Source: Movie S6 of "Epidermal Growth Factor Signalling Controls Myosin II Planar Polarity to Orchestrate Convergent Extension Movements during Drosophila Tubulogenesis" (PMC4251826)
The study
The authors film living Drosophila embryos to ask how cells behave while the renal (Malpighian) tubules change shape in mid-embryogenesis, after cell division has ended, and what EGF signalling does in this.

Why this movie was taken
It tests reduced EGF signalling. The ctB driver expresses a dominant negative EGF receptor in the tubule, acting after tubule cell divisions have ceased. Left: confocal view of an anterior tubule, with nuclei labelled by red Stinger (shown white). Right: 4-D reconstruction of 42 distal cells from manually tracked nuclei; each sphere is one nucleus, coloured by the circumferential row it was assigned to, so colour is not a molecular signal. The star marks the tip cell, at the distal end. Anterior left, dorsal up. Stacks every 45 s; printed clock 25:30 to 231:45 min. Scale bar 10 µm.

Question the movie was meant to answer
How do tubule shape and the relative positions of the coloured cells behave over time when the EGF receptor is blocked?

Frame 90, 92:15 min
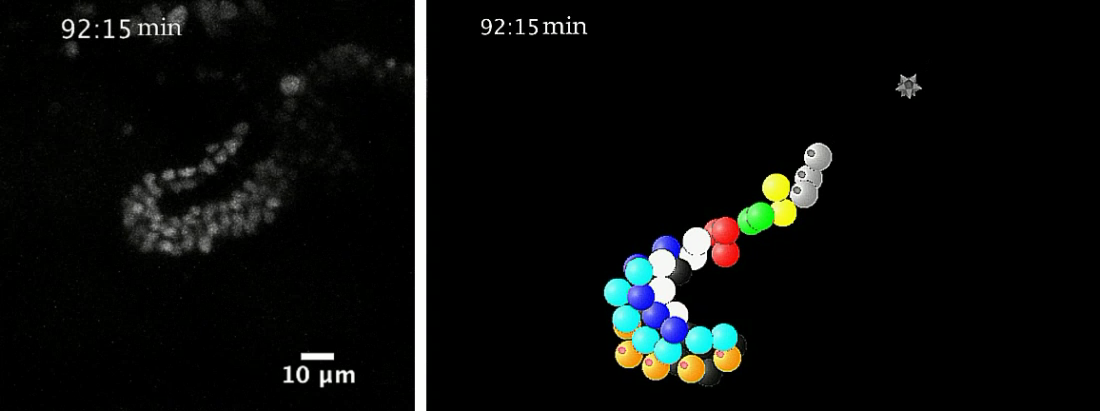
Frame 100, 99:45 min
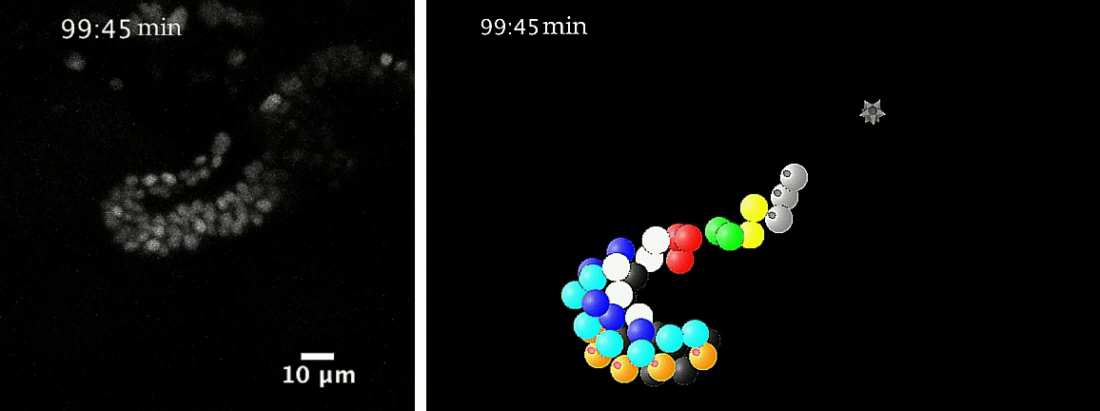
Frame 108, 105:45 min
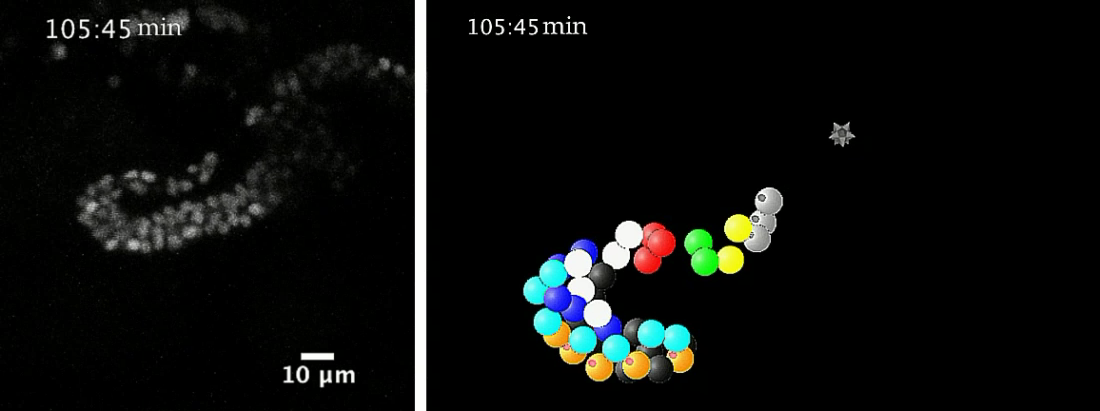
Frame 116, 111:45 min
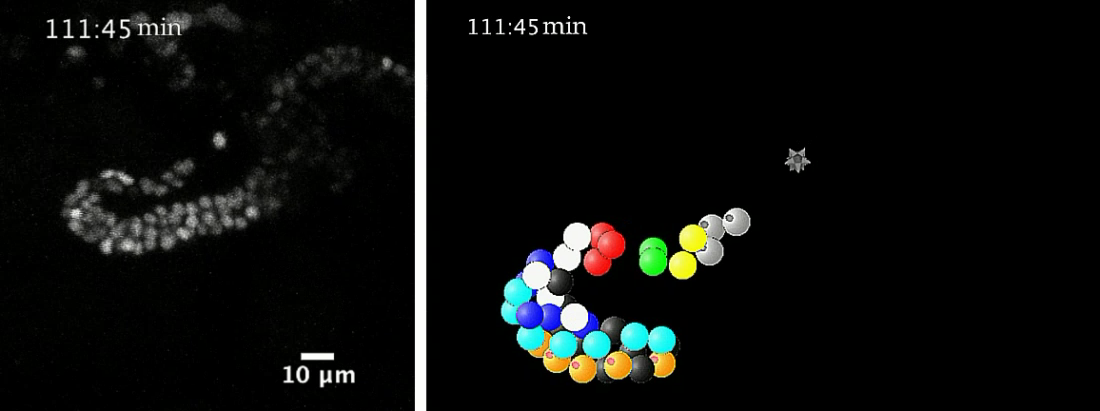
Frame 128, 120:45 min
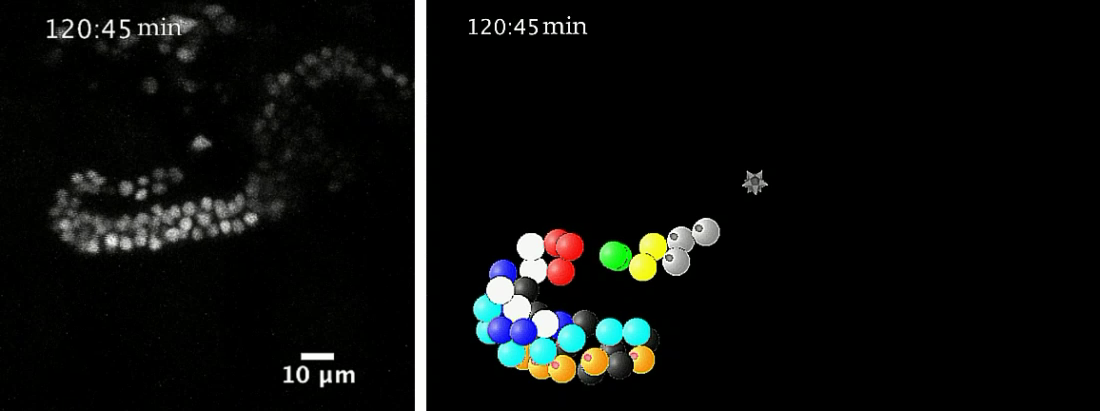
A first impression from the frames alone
The tip cell parts from a second labelled tissue at about the time the arm surges forward. Seen: up to about 108 min the bright nucleus that matches the tracked tip cell sits at or very near the anterior end of another chain of labelled nuclei. By 111:45 it is isolated, with a dark gap behind it. The chain stays behind while the tip cell and arm surge anteriorly together (about 106-116 min), although tip cell and arm remain visibly separated. Known: in normal embryos the tip cell releases from one alary muscle and springs to the next. Inference: the tip cell may have been held on or near this second tissue (another tubule or gut), and its release let the arm recoil. The notes treated the anchor as wholly unseen and did not examine this neighbour. Adjacency in the confocal view does not prove contact.

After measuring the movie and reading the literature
Kidney-tubule tip cell lets go, springs forward
In one fly embryo with EGF receptor signalling blocked in the kidney tubule, the tip cell parts from a neighbouring tissue and then jumps forward in under a minute, with the tubule end following; this resembles the muscle-anchor release known in normal embryos, but the anchor itself is not visible here.

The tests that would settle this are missing. There is no muscle or membrane marker, no depth, no laser cut and only one EGFR-DN embryo (S5 and S6 are the same recording). The control check I could run found no snap (0 of 1).

The far end of the anterior renal tubule is held by one tip cell. In normal embryos this cell grips successive alary muscles and recoils forward as each grip breaks. Here EGF receptor signalling is blocked. The first reader saw the tip cell part from a second labelled tissue as the arm surged.

The parting is real in this embryo. The bright nucleus is the tracked tip cell. To about 101 min it abuts the head of a dim chain in projection; by 102.75 min the centres are 6.7 µm apart and by 113.25 min 21.5 µm, while the chain head stays within about 2 µm. The largest of about 200 one-frame tip steps, 3.8 µm, falls at 106.5-107.25 min, with the distant arm and arch regions still. The arm end is then faster for a few minutes; the kink is not.

The tip nucleus is elongated in all six frames from 102.75 to 106.5 min and round at 107.25. I do not claim this shows tension. Among other segmented objects 17 of 90 are as elongated, some of them merged nuclei, and the control tip never exceeds the threshold in 66 frames, though at coarser resolution. The tip also neared the arm for over ten minutes before the snap, so release is not the whole cause of the movement.

The chain is a poor candidate for the anchor: the gap opens four minutes before the snap, the chain does not spring back, and the control tip parts from a similar chain at about 97-108 min without a snap. It is probably posterior tubule, as the S1 caption suggests. Thin processes and depth are invisible, so contact is not excluded.

An unlabelled alary muscle is the best inferred anchor, about 0.6. Weavers and Skaer (PMC3898071, opened) report muscle deformation, detachment and forward recoil in normal embryos. The source paper cites this tether but does not show the event: Fig 3D gives first and last frames only, and Figs 1, 2, 5, 7, S1 and S3 do not show it. What is left as new is one EGFR-DN example of a known kind of event. Whether EGFR loss alters release is untested. A muscle and membrane marker with the same nuclear label, in several EGFR-DN and control embryos, would decide it.

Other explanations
1. The chain itself bears the load (first reader). For: abuts the tip in projection to about 101 min. Against: gap 6.7-9.9 µm in the 4 min before the snap; no chain recoil; the tip also parts from a chain in the control, without a snap. Thin processes and depth are unseen. About 0.12.
2. The chain is a bystander, probably posterior tubule (S1 caption names the pMpT there; identity in S6 is inferred). Compatible with the best explanation. About 0.75.
3. Active crawling or filopodial pulling, no elastic recoil. For: no single exclusive jump; steady approach beforehand; filopodia known (PMC3898071). Against: rounding and largest step coincide. About 0.2.
4. The stretch is two overlapping nuclei, or ordinary variation in outline. For: 17 of 90 other objects exceed 2; summed intensity varies about 30%. Against: 6 consecutive frames, a constant direction, no second object left over. About 0.25 for the stretch only; it would leave the parting intact.
5. Drift or splice. Against: other regions still. Below 0.03.

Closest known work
PMC3898071 (Weavers and Skaer 2013; opened in part). Same: transient alary contacts of about 30 min, muscle deformation, detachment and forward recoil of the anterior tip cell. Differs: I found no EGFR-DN tubule, tip-nucleus shape or parting from a labelled neighbour in the passages read. Left as new: one EGFR-DN example, with anchor unseen.
PMC10822924 (opened in part): review repeating sequential A5, A4, A3 adhesion.
PMC4251826 (source, opened): mentions the tether only.
PMC2941037 and PMC10366990 (not opened): guidance; laser recoil method.

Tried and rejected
Automatic nearest-neighbour gap and dim-tissue edge distance jumped between objects; replaced by one tracked chain nucleus, invalid before 102 min. The star is too smooth for the snap (0.5-1.4 µm per frame). The first star detector failed near the frame top. Depth could not be recovered. S7 tip not identified. S2 star speed rises only weakly, 1.6 to 2.4 px/min. Control S1 shape and step test: negative, with limits of about 0.53 µm per pixel, a tracking window of ±5 px around hand-read positions that could hide a larger jump, and a tip that dims at 101-107 min. Nuclear stretch as a specific tension signal: withdrawn as a claim after 17 of 90 other objects also exceeded 2. 'Whole arm surges' narrowed to tip and arm end.

